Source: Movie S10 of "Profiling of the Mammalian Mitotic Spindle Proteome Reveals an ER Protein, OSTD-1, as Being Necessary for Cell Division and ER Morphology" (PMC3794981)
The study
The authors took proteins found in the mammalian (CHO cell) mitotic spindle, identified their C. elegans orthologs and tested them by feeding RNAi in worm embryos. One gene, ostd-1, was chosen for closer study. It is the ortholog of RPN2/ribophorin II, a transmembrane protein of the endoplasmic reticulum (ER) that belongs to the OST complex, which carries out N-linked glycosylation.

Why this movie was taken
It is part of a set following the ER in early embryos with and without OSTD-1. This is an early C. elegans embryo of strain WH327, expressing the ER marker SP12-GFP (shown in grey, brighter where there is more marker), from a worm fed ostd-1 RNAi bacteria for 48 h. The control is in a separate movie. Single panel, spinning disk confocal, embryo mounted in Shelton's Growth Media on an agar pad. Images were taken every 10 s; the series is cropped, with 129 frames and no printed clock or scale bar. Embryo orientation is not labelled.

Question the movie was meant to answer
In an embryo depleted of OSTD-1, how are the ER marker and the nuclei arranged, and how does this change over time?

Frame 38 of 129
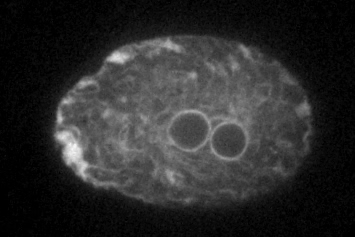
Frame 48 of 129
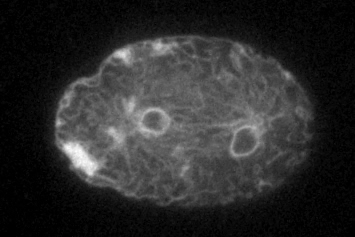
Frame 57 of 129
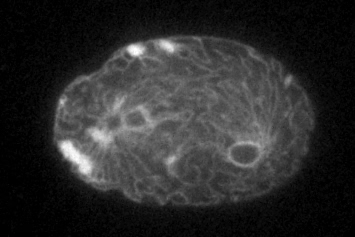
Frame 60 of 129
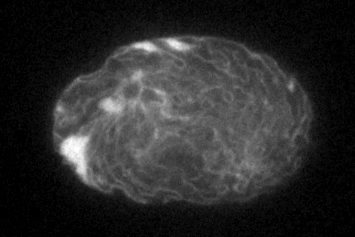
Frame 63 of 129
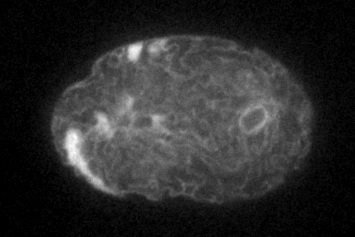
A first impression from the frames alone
Joined pronuclei come apart at mitotic entry and each genome goes to its own half. Seen: the pronuclei meet by about frame 22 and stay pressed together until about frame 38. They then part, and each remains beside the aster on its own side through frames 57-63. Later nuclei rebuild separately in the anterior (several) and posterior (one, bilobed). Inference: the anterior cell may carry only maternal chromosomes and the posterior only paternal ones, so the embryo could be a mosaic of uniparental cells. Established knowledge: in other work, raising cortical pulling by GPR-1 overexpression makes worm pronuclei segregate into different daughters. The strong rocking here fits that kind of force excess. A link from an ER glycosylation subunit to pronuclear coupling or cortical force would be new, but the second depleted embryo keeps one spindle, so this may be a rare outcome or an accident.

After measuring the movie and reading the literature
Egg and sperm nuclei pulled apart before division
In one worm embryo short of an ER sugar-adding protein, the egg and sperm nuclei met, came apart while still enclosed, and each stayed with one pole; the authors report this, and one of their other movies, labelled a missing spindle midzone, may show the same event.

In a normal worm zygote the egg and sperm nuclei meet near the rear, move to the centre and turn together until the two centrosomes lie on the long axis. One spindle then gathers both chromosome sets. The one control ER movie does this: the pair turns from 17 degrees to well beyond 50, stays joined and flattens into one spindle. The other depleted ER embryo, with clumps, does the same.

The embryo in Movie S10 does not. The nuclei touch at about frame 22 and stay in contact for about 16 frames. The pair turns only 30 degrees, then swings back to 14. From frame 38 a gap opens, until the centres are 102 px apart at frame 50 in an egg 264 px long. Both are closed rings when they part, and each stays beside an aster-like ER focus. No splice or repeat explains it. Several nuclei later form in front and a bilobed one behind. The observation holds, in one embryo.

It is also the authors' own: Fig 4K-O and the movie legend describe precocious separation, in 1 of 41 embryos. The nearest other result is forced LIN-5 recruitment to the cortex, which separates centrosomes with their pronuclei before a bipolar spindle forms (PMC6214656).

The cause is untested. Excess pulling, stalled rotation, weak attachment and stress through a leaky eggshell all remain. Against excess force, the second depleted ER embryo is calm; against tilt alone, a strongly tilted embryo still forms one plate. One parental genome per daughter is inferred from position: there is no chromatin marker or parental label here. A link from OSTD-1 to pronuclear coupling is not established.

One reading may be left as new. Movie S7 is shown as loss of the spindle midzone, a class of 3 in 12. What is missing must come first: it starts after meeting, chromatin and tubulin share a channel, and in frames 1-3 the two bodies are only 31-34 px apart, about the contact distance. Yet a round anterior nucleus still holds its chromatin while other chromatin lies by the posterior aster. No shared plate is seen, and both sets stay condensed for some 50 frames while the half-spindles swing, before clusters of small nuclei form. In S5, by eye, an ordinary anaphase at frame 84 has rounded nuclei by frame 100. So a shared spindle probably never formed in this one embryo; I give that 50%. Full films of the other two midzone embryos would test whether it extends further.

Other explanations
1. Stalled rotation with normal pulling, about 30%. For: 30 deg then back to 14; the paper reports tilted spindles in this RNAi. Against: S6 is strongly tilted yet forms one plate, so tilt alone is not enough.
2. Weak pronuclear adhesion or centrosome attachment from ER/envelope defects, about 15%. For: ER protein depleted, ER clumps. Against: each nucleus keeps an aster; S9 has clumps and stays joined.
3. Osmotic or mounting stress through a weak eggshell, about 15%. For: permeable eggshells after OST knockdown (PMC3653792); S7 was in Egg Salts. Against: S10 was in Shelton's medium.
4. Other, including chance, about 5%: only 1/41 in the paper. Focus or splice artefact under 3%.
For S7 only: the paper's reading, a spindle that lost its midzone in anaphase, or a partly formed shared spindle torn early. Against: round anterior nucleus with its chromatin while other chromatin is already at the posterior aster; no shared plate seen; chromatin still condensed some 50 frames later. For: late start, posterior mass out of focus, and bodies still near contact distance in f1-3.

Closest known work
PMC3794981 (source, opened in passages plus Figs 3, 4): the same embryo, reported at 1/41. Nothing is new in the event itself.
PMC6214656 Fielmich 2018 (opened, passages): nearest other result. Cortical LIN-5 recruitment gives 'separation of centrosomes and their associated pronuclei even before formation of a bipolar spindle' and strong rocking (Videos 16, 17). Same outcome; cause there is a deliberate force excess.
PMC2686839 Panbianco 2008 (opened, passages): csnk-1(RNAi) gives GPR-1/2- and LIN-5-dependent excess movement; separation not found in passages read.
PMC8956289 Velez-Aguilera 2022 (opened, passages): excess pulling gives early membrane scission between pronuclei.
PMC3653792 (opened, passages): ribo-1/ostd-1 RNAi gives missegregation, micronuclei, permeable eggshell; separation not found in passages read.
PMC7544505 (abstract only): lamin persistence keeps genomes unmixed.
GPR-1 overexpression with uniparental lineages is from memory; searches did not return it.
Left as new: the rereading of S7, and the reversed-rotation measurement in one embryo.

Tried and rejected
Splices or duplicates: none at the event. Focus loss: both rings in section as the gap opens. CORRECTION: my earlier S7 figure, 31 to 90 px, mixed measures; the 90 px at f8 joins asters and chromatin. Comparable values are about 31-34 px (f1-3; large body to posterior patch) and about 45 px at f7 (leading anterior chromatin to posterior mass). So S7 starts near the contact distance of S10 (34 px), and its parting is smaller over these frames than I first said. Chromatin amount per side in S7 could not be measured; no ploidy claim. First rotation script gave no output, rewritten. Tracker after f51 not used. Tilt alone as sufficient cause rejected by S6.

